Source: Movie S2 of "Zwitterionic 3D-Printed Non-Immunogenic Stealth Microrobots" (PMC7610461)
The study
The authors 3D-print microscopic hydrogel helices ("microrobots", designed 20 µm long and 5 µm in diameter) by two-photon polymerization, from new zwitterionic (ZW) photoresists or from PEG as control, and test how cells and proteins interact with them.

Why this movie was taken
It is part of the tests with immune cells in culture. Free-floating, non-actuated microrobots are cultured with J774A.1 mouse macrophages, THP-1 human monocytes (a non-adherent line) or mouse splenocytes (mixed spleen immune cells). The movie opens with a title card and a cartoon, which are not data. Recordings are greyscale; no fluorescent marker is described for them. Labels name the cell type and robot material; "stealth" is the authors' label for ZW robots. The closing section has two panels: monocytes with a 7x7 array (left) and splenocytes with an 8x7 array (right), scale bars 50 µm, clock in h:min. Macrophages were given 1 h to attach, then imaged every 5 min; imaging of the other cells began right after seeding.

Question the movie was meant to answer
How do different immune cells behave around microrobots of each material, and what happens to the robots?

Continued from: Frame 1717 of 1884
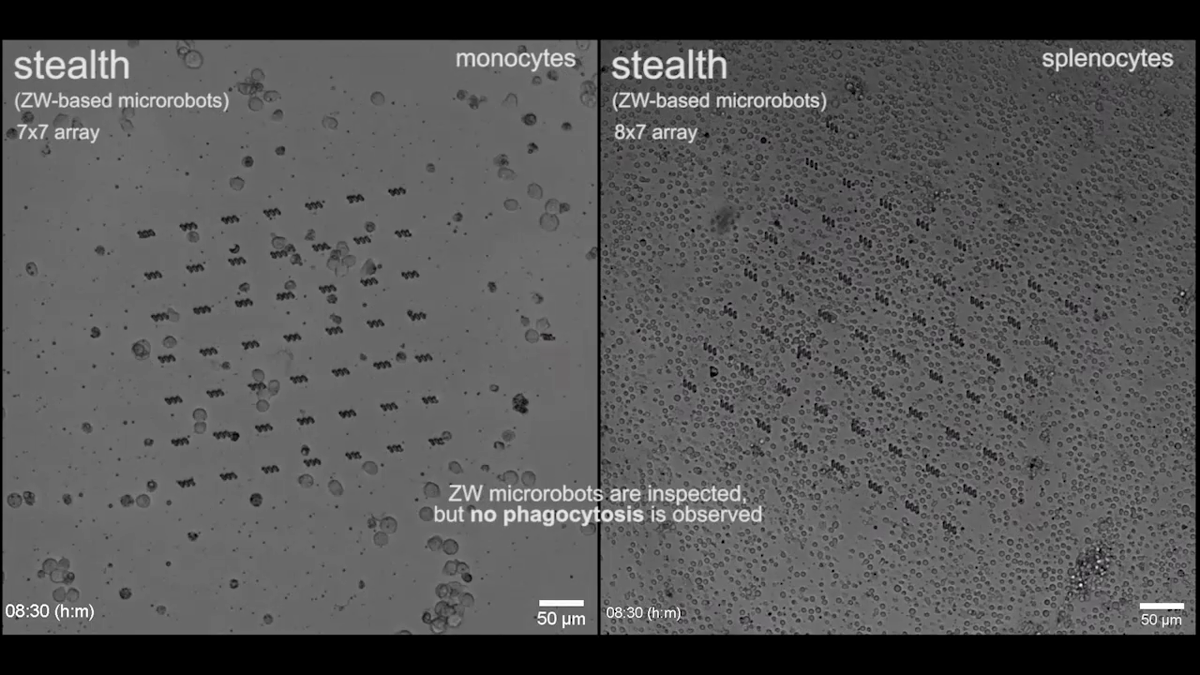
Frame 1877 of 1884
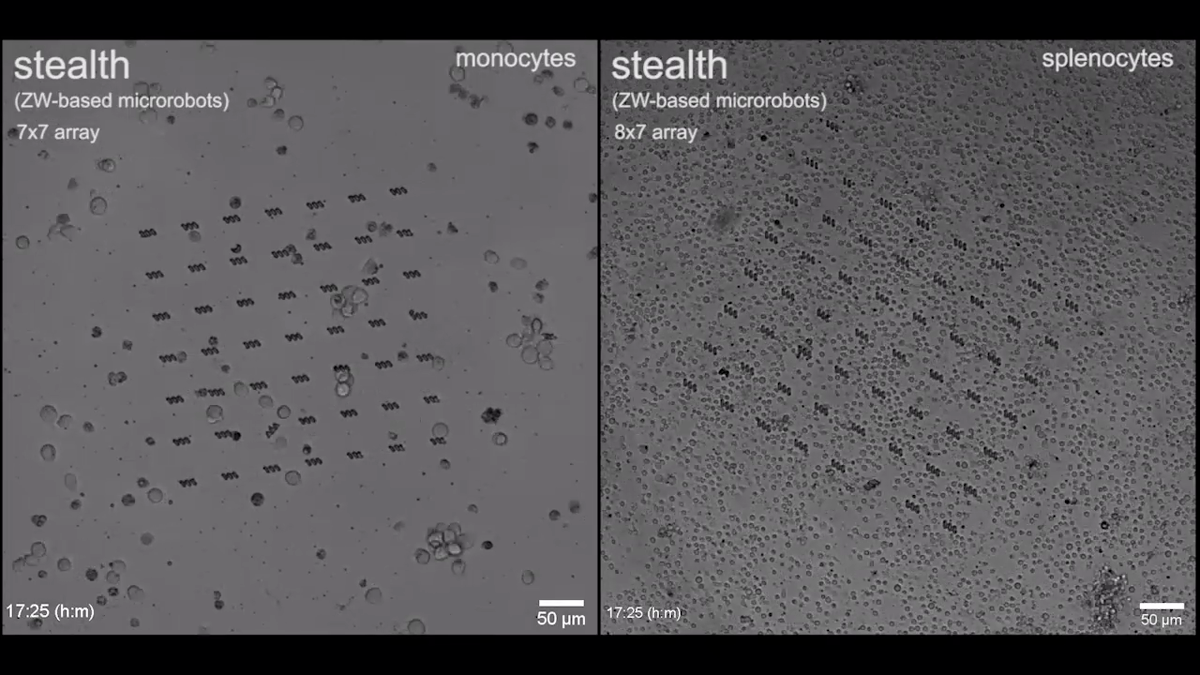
The THP-1 monocytes now stay in groups, and some of these linger at ZW helices for hours. The chain beyond the array compacts by about 10:05 and persists, changing shape repeatedly. Inside the array a group of several cells keeps beside or partly over the same helix from about 11:25 to 15:50, and at the outlying helix a petal-like group with one drawn-out cell stays from 14:20 to 17:25. Both helices keep their places with coils visible, so long contact still brings no clear wrapping. Cell–cell adhesion probably holds the groups.

One array robot does move: a round monocyte lies against it at 14:45, it is pivoting at 15:25, and by 16:05 it has turned by about 60–70°. The timing makes pushing by that cell likely. The lobed mass I called fixed moved about 30 µm around 13:10–14:20, so its attachment was temporary.

Fine dark particles on the monocyte dish have also become fewer, roughly halving after 08:30. Many fade where they lie with no cell seen on them, so dissolution or detachment is as plausible as clearance by cells.

The splenocyte array holds until 16:45. Then one lower-edge helix tips up by 17:10, after elongated cells appear nearby; a crawling adherent splenocyte is a possible cause. Neither culture shows clear uptake.

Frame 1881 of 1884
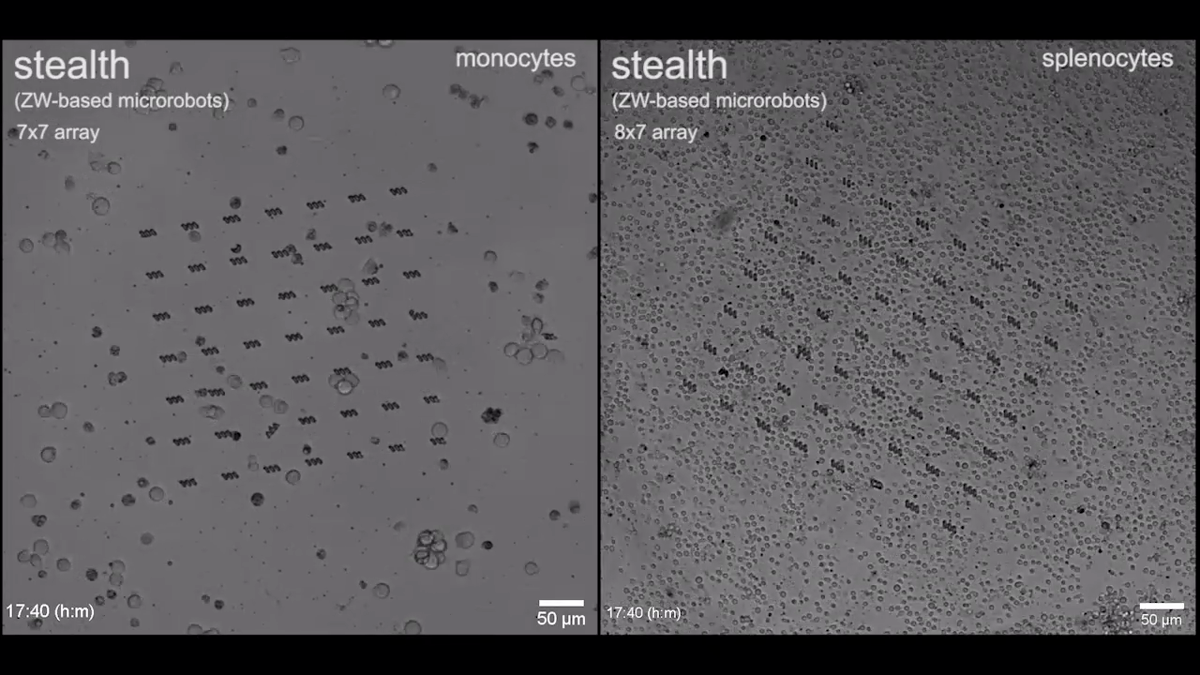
The THP-1 monocytes are still rearranging around one another rather than engulfing robots. In 15 minutes the compact ball beyond the array's lower edge moves about 15–20 µm, loses contact with two cells at its side and takes a rosette form, and a group inside the array tightens beside a helix. Such loose packing fits weak, reversible cell–cell adhesion, with flow probably helping. Cells next to another mid-array helix shift against it, yet a helix remains visible at all 49 array places, including the turned one. At the outlying robot the petal-like group spreads into a row, and the helix beside it shows the same outline, place and angle as before, so it has been contacted for hours but not taken up.

In the splenocyte array the lower-edge helix that had tipped up swings to another angle without leaving its place. It still appears as a short dark body, as expected for a helix seen partly end-on, and the splenocytes around it are too small to contain it; a neighbouring cell or flow could turn it. The other helices keep the pattern, and the large clump shifts and looks looser. After more than 17 hours clear uptake is absent in both cultures, though without PEG controls this cannot be credited to ZW chemistry.

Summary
J774A.1 macrophages adhere, crawl and grip objects. In other work, receptor binding to adsorbed proteins drives actin to wrap a target; hydrated ZW surfaces should give receptors little hold. In the PEG culture, one macrophage reached toward its helix at 00:24, held it by one end at 00:26, overlapped it by 00:30 and carried it, at full length, through changes of shape until 03:06. In the crowded ZW culture, macrophages tilted, turned and moved helices over 30:25; robots hidden among cells came out again, a central contact that stalled around 22:25 had separated by 23:05, and 13 of 15 marked robots were still exposed at the end. In the sparse ZW array, dividing macrophages displaced about a dozen helices by 07:25; two loosened robots drifted out of the field, and one corner helix lay within a cell's outline from 15:25 to 15:55. THP-1 monocytes mostly drifted as round cells, then clustered, sometimes staying at a helix for hours and probably turning one. Splenocytes carpeted their array, where one helix tipped up after 16:45. Neither culture showed clear uptake by 17:40.

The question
The movie answers it partly. Macrophages handle both materials: one PEG robot was probably engulfed (frames 153–501), whereas nearly all ZW robots were left exposed, many after being contacted and moved (frames 573–1117 and 1121–1561). Release after contact is seen directly. It may not be universal: the corner ZW helix looks much like the captured PEG robot (frames 1545–1561), but is followed for only 30 minutes. The control is a single robot in a separate culture ending at 03:06, and internalization was proven for neither. Monocytes and splenocytes showed no clear uptake (frames 1565–1881), but weak traction, limited engulfing capacity and missing PEG controls mean these cultures cannot show that ZW chemistry caused this.

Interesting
1. Macrophages separate moving a ZW helix from engulfing it, and both the PEG capture and a stalled ZW contact began at one tip. Grip may form without a phagocytic cup, or cells may simply push. I am confident of displacement and release, unsure of the mechanism. Image F-actin and membrane in 3D on PEG and ZW arrays matched for cell density, with and without serum, and measure traction.

2. One recently divided macrophage appears to take in a ZW corner helix at 15:15–15:55, after hours beside it. This could be late uptake, perhaps after local fouling, or a robot held above or below the cell. Overlap is clear; internalization is not. Follow such cells for hours longer with a membrane dye, and stain for surface protein on that robot.

3. Macrophages in the sparse ZW array divide beside robots, in three events between 11:15 and 15:45, and one gathers dark debris. The cells are therefore active while most ZW robots stay outside them. My confidence in division is high, while uptake of the debris is unproven. Compare division rates in robot-free cultures, and add opsonized beads to the same dish as a positive control for phagocytosis.

